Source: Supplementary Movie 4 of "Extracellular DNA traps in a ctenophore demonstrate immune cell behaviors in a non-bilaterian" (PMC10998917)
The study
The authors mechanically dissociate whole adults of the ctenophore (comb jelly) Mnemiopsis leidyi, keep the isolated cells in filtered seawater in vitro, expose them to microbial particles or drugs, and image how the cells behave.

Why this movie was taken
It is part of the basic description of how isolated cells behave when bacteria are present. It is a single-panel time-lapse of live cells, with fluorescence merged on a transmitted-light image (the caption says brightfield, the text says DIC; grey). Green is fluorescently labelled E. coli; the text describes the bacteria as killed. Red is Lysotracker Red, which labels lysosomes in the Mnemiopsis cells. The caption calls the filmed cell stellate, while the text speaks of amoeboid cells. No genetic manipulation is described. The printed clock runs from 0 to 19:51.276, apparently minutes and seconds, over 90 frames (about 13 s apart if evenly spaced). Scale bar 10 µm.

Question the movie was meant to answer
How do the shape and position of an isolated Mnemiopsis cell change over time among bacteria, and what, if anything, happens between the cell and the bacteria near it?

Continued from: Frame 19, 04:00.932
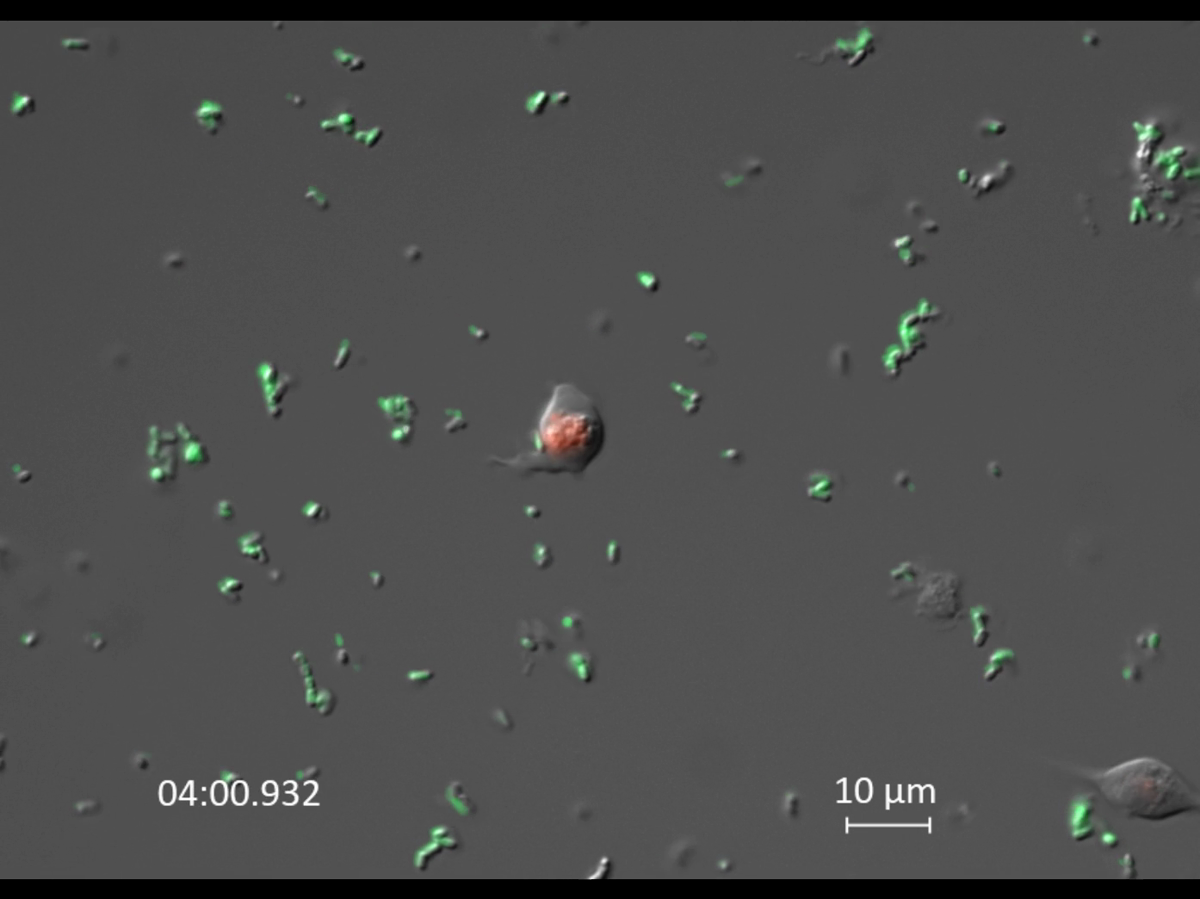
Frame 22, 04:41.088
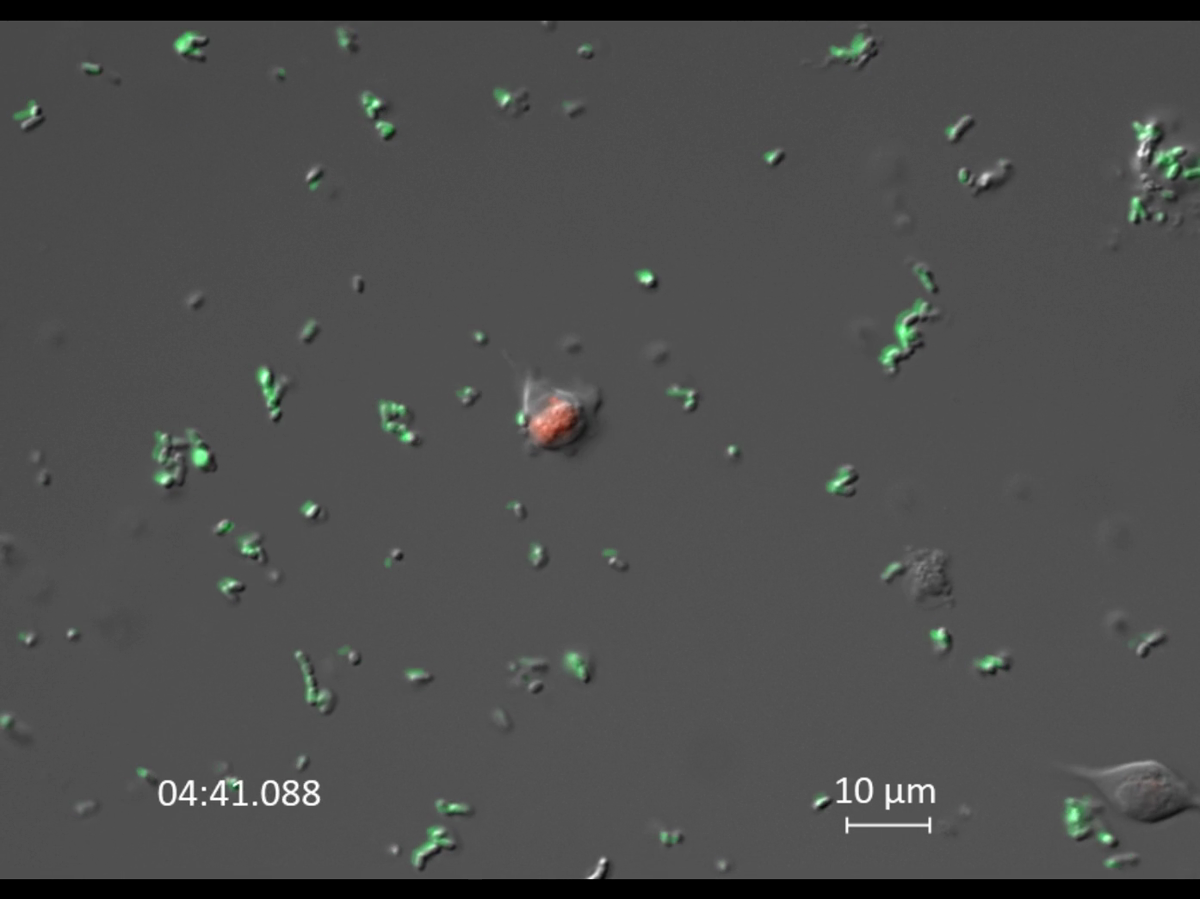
The central cell now appears to have a bacterium stuck to its surface, the strongest sign of capture so far, though it has not visibly swallowed it. The bacterium remained at the margin for 40 s while the cell rounded up and remodelled its protrusions. It moved about 3 µm as the lysosome-filled body shifted about 2 µm the same way, whereas nearby clumps barely moved. Travelling with the cell favours adhesion over chance overlap. The bacterium seemed to lie within the cytoplasmic outline at first but now bulges from the edge, so it is probably bound outside or only partly wrapped.

The long process thinned within 13 s, then vanished from its old direction as another rose beside the bacterium at a steep angle to the first. It may have swung around or been replaced. The newer one now ends in a fine strand, and a ragged fringe surrounds the body, fitting renewed actin-driven probing. The Lysotracker cluster lies close to the bacterium but contains no visible bacterial signal, so digestion is not shown.

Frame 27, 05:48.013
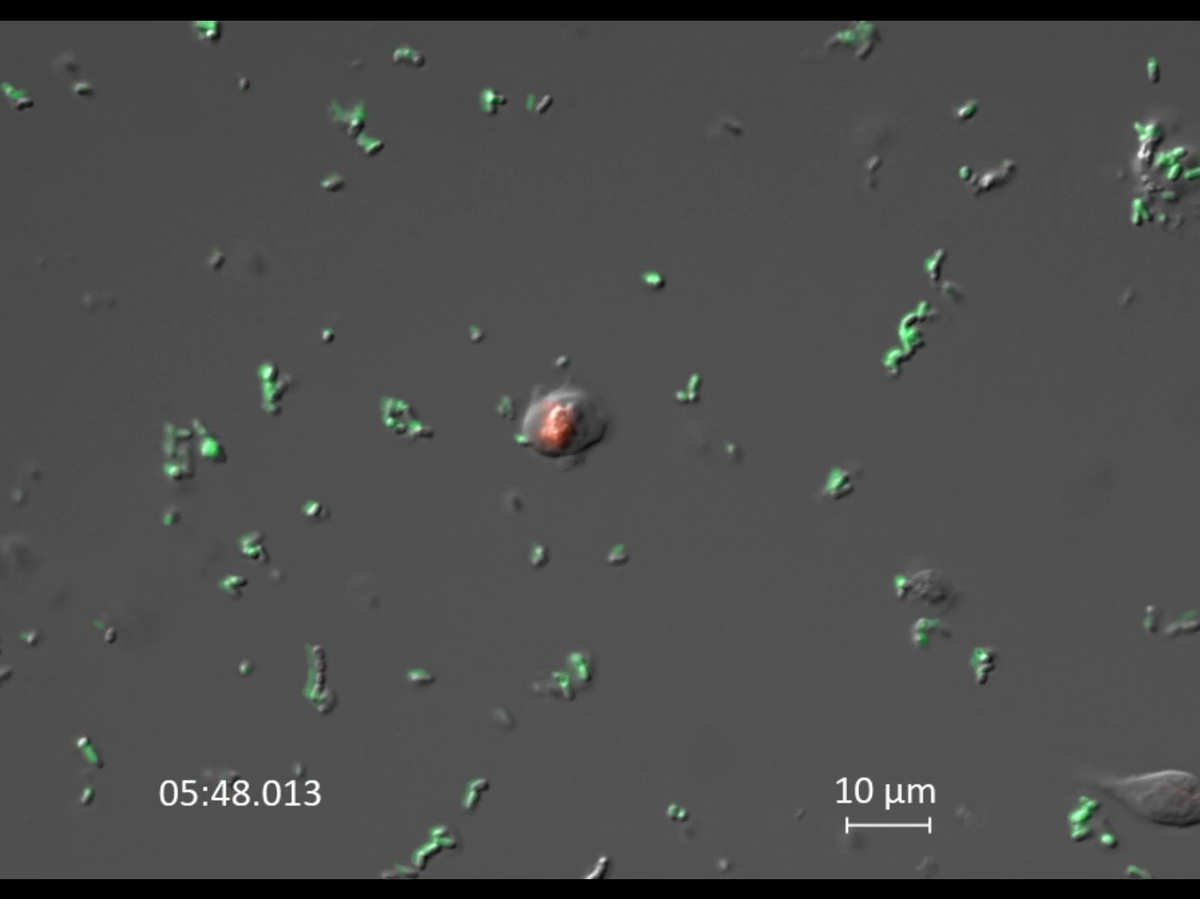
The central cell still holds a bacterium at its edge but is not visibly engulfing it. The bacterium stayed beside the lysosome-rich side for another 67 s, appearing end-on, then lengthwise along the margin, then nearly end-on again. This fits attachment at one spot that lets it pivot, although replacement by a similar bacterium between frames cannot be excluded. No cup has closed around it, and no bacterial signal enters the Lysotracker cluster. Two other bacteria approached the margin, but neither has clearly been captured.

Meanwhile, the cell withdrew the process beside the bacterium within about 27 s and briefly became angular. It then extended a thin process, roughly 5 µm long, from the opposite side, which sharpened to a hair-like tip, shortened to about 3 µm within 13 s and was lost by the end. That speed suggests a filopodium or a stretched membrane strand. Clear cytoplasm now forms a smoother, rounded body about 10 µm wide, with the lysosomes off-centre toward the bacterium. This probably reflects cortical tightening and weaker spreading, not sustained travel.

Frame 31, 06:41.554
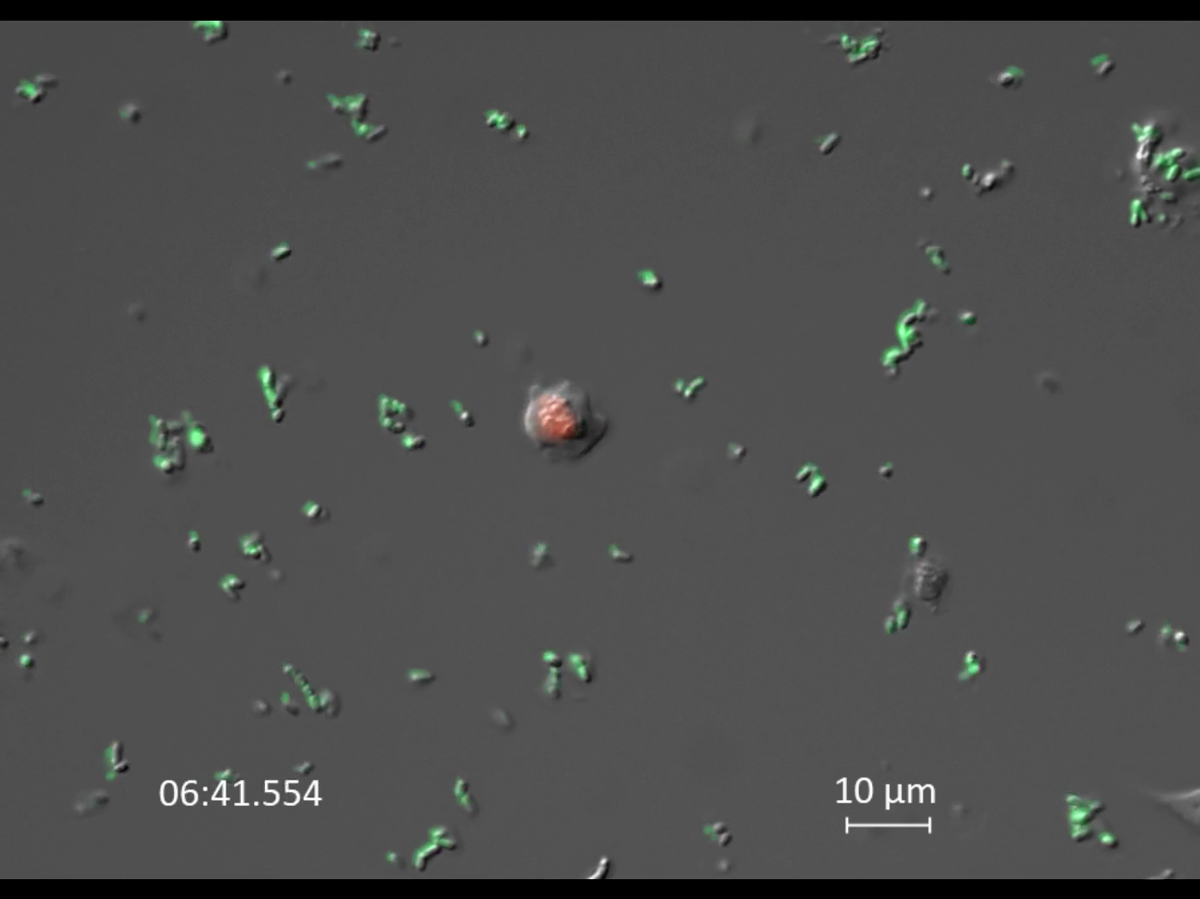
The bacterium on the central cell's edge has almost faded from view, but whether by uptake, release or loss of focus is unresolved. Its signal was clear beside the lysosome-rich side 13 s into the interval and much weaker 13 s later; after that only a trace barely above background remained at the same site on the rim. No cup or internal bacterial signal appeared. Tilting or sinking out of focus would explain such a trace better than complete detachment, but the signal is too weak to decide. The separate bacterium that had been near this margin drifted away.

The cell meanwhile fanned a thin, blurred lamella out on the side away from the bacterium and drew it in again within about 40 s. It also put out thin processes about 4 µm long on two opposite sides. One vanished within 13 s; the other ran up to a small, bacterium-like body, then shrank back to a short spike, leaving that body blurred and unattached. This fits brief probing with weak adhesion.

The Lysotracker cluster widened only slightly, from about 3.7 to 4.1 µm across its short axis, and looks more granular; digestion is not shown. The spindle-shaped neighbour slid mostly out of view, about 8–9 µm along its axis, much of it early, again fitting gliding or drift.

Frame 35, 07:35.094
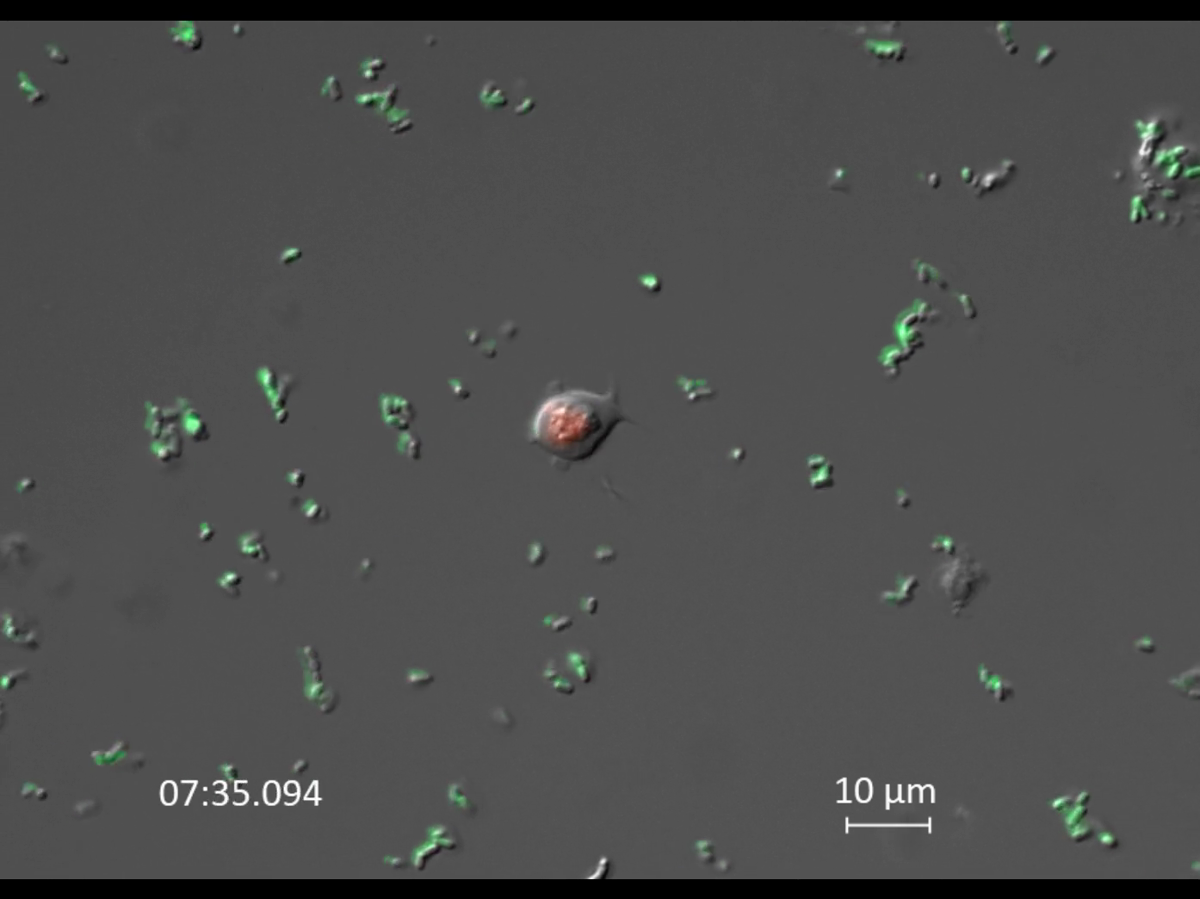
The central cell has tightened into a compact body while still probing, and a faint bacterial signal lingers on its rim. Within about 27 s its ragged lower fringe shrank to a few small lobes and the body became a smooth oval. One end then drew out into a short point, which has since become a two-horned corner away from the lysosomes. This fits a contracting cortex with protrusion confined to a small region, though neither actin nor myosin is labelled.

The cell also trailed a hair-thin strand, roughly 6 µm long, beside the lobes. Its outer part now lies apart from the margin, so the strand may have snapped, or its base may be out of focus. A retraction fibre or filopodium is likely.

On the lysosome-rich side, weak bacterial signal rises slightly over the last 27 s at the site where the earlier bacterium faded, and a small body now sits on the margin just beside it. The earlier bacterium may therefore have stayed attached out of focus, though a new arrival could look the same. The Lysotracker cluster shifted only about 1 µm and still contains no visible bacterial signal. The spindle-shaped neighbour has left the field.

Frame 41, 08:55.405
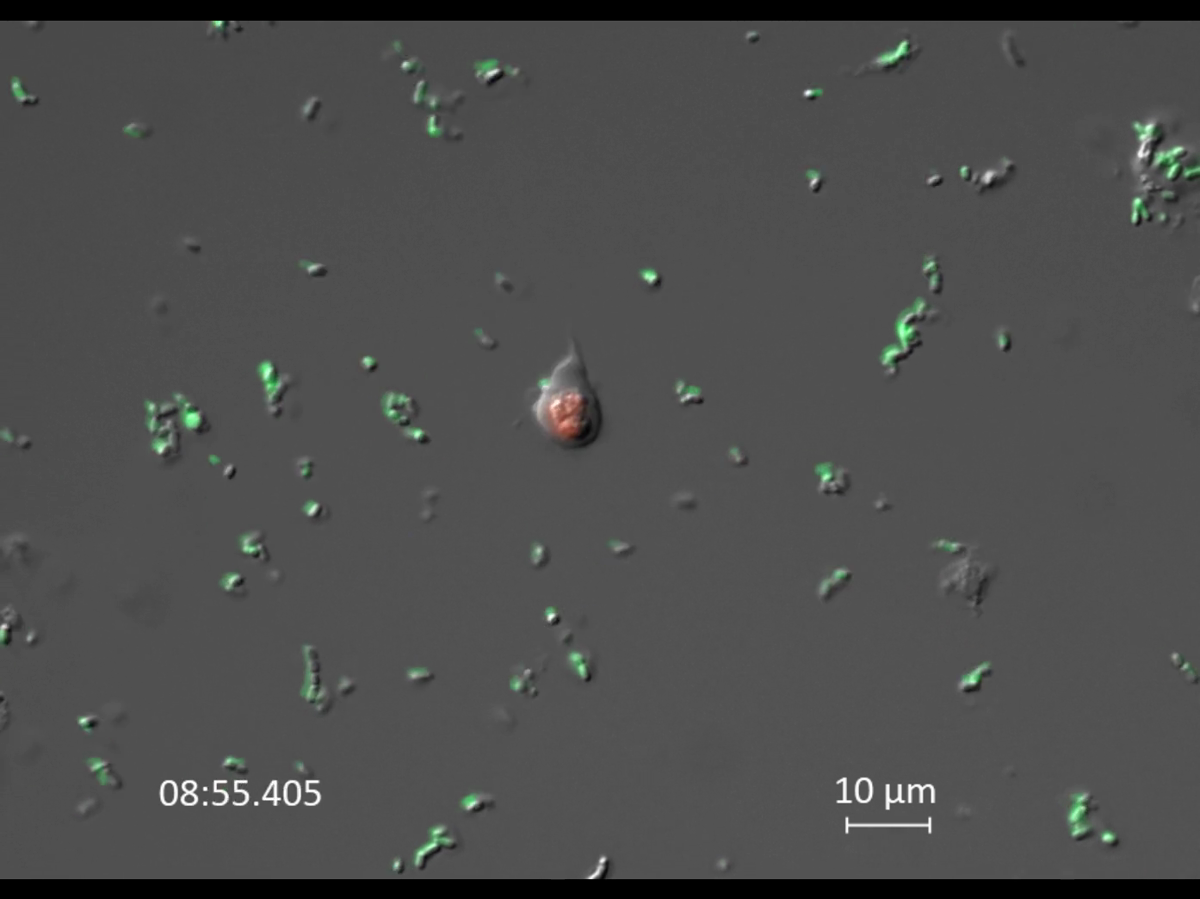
The central cell clearly carries a bacterium on its margin and has built a new process beside it, so contact continues but uptake is not shown. Within 13 s the faint signal on the lysosome-side edge became a distinct bacterium jutting from the rim. Over the next 40 s it lay back as a weaker streak, then clearly lengthwise, along the margin, about 3–4 µm farther round, and finally shrank to a compact spot while the cell reshaped. This fits an attached bacterium that pivots and shifts along the surface or is carried by it, though replacement between frames is possible.

The two-horned corner withdrew within about 27 s. A thin process, roughly 4 µm long, then projected near the bacterium but was gone 13 s later. In the last 13 s the rounded cell pushed out a broad-based, tapering process about 6–7 µm long, probably through fast actin assembly. Its base adjoins the bacterium, but it points past it. The Lysotracker cluster moved only about 1 µm and contains no visible bacterial signal.

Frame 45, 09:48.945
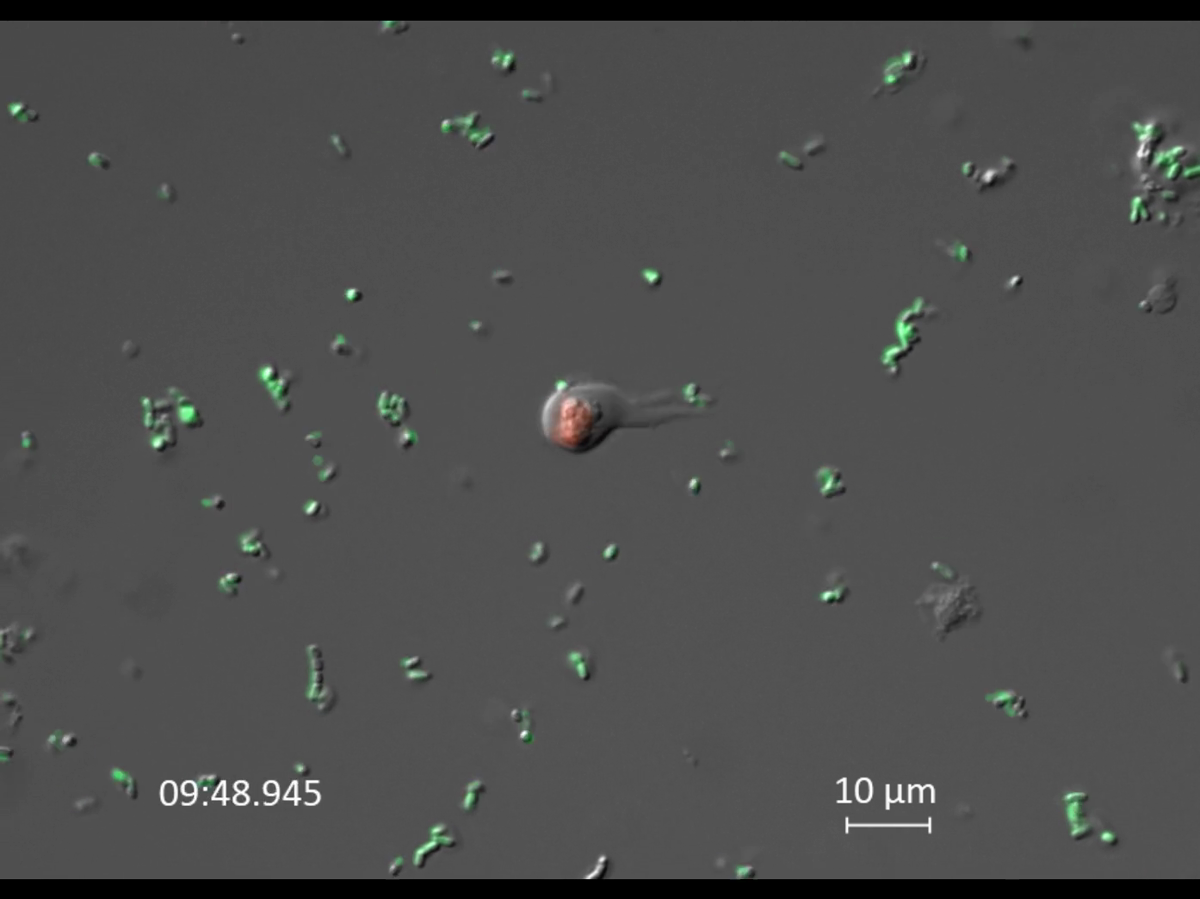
The central cell is swinging a growing process away from its attached bacterium and toward others, so it appears to be sampling its surroundings in three dimensions. The broad-based process first bent and blurred, probably as it lifted out of focus, then reappeared curving across the top of the body. By the end it had turned about 90° in total and reached roughly 10 µm, drawn out from a broad cytoplasmic base into two nearly parallel strands, or a thin sheet with thickened edges. Such a sweep suggests a weakly anchored process driven by actin growth and cortical contraction, although passive bending could contribute.

One strand now reaches a small bacterial clump that had stayed almost still throughout, so the cell came to the clump rather than the reverse. Adhesion or pulling is not yet shown.

The bacterium on the rim persisted for another 53 s, turning from lengthwise to nearly end-on, which strengthens the case for attachment. It still protrudes, and the Lysotracker cluster shows no visible bacterial signal.

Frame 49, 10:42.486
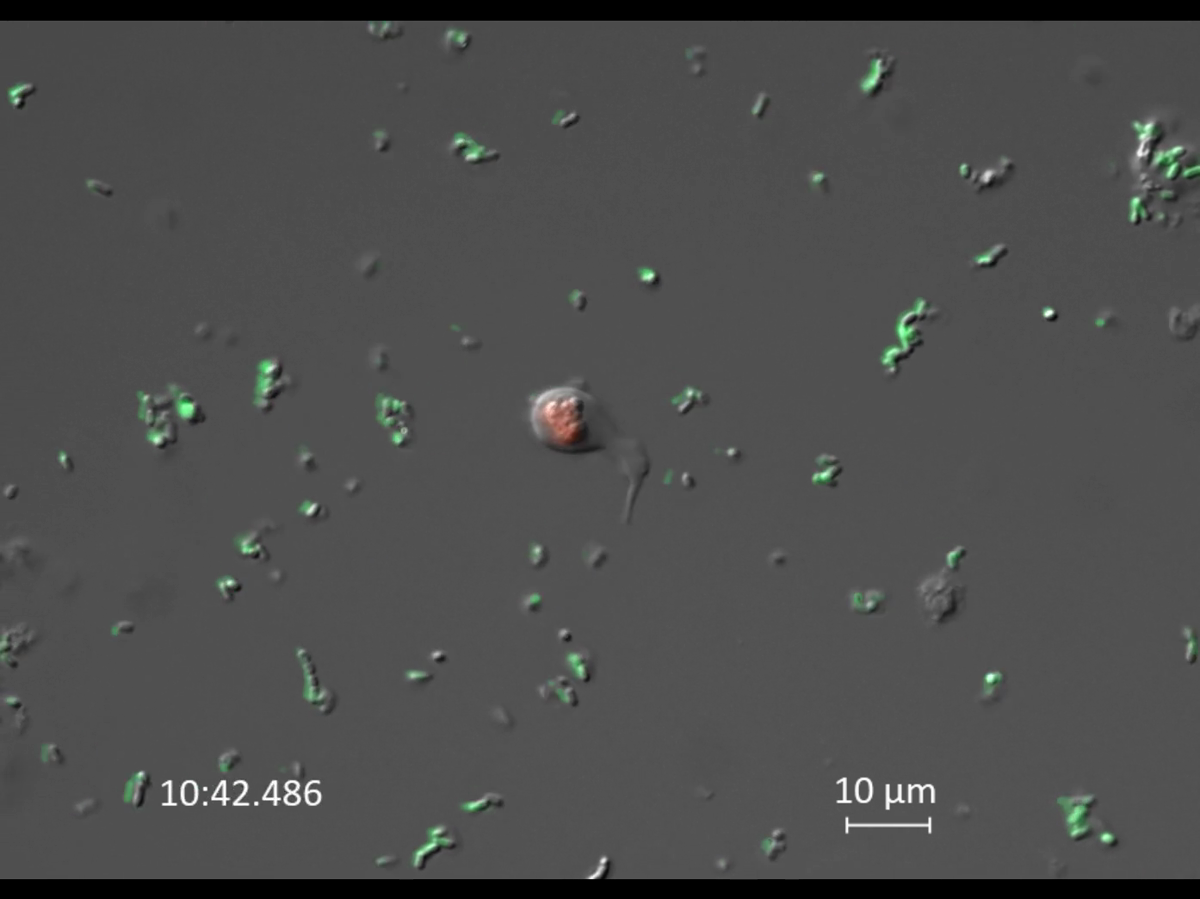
The central cell is sweeping its long process past bacteria without collecting them, which points to weak adhesion or none. Within 13 s the process left the clump it had reached and pointed toward a single bacterium. Over the next 27 s it bent past that one too, leaving both near their old positions. Its broad base has thinned to a faint, strongly curved neck, beyond which a wider piece of cytoplasm tapers into a tail. The whole process may span about 12–14 µm. Such bending suggests a flexible, mostly unattached extension, moved by cortical forces or partly by flow; the faint neck is probably out of focus, though it could be stretched very thin.

The body shifted only about 1–2 µm away from the process, so it is not being towed forward. Bacterial signal remains on the opposite rim, but dimmed and shifted sideways after briefly jutting outward. Loose attachment, tilting or partial covering could explain this. The Lysotracker cluster still shows no bacterial signal.

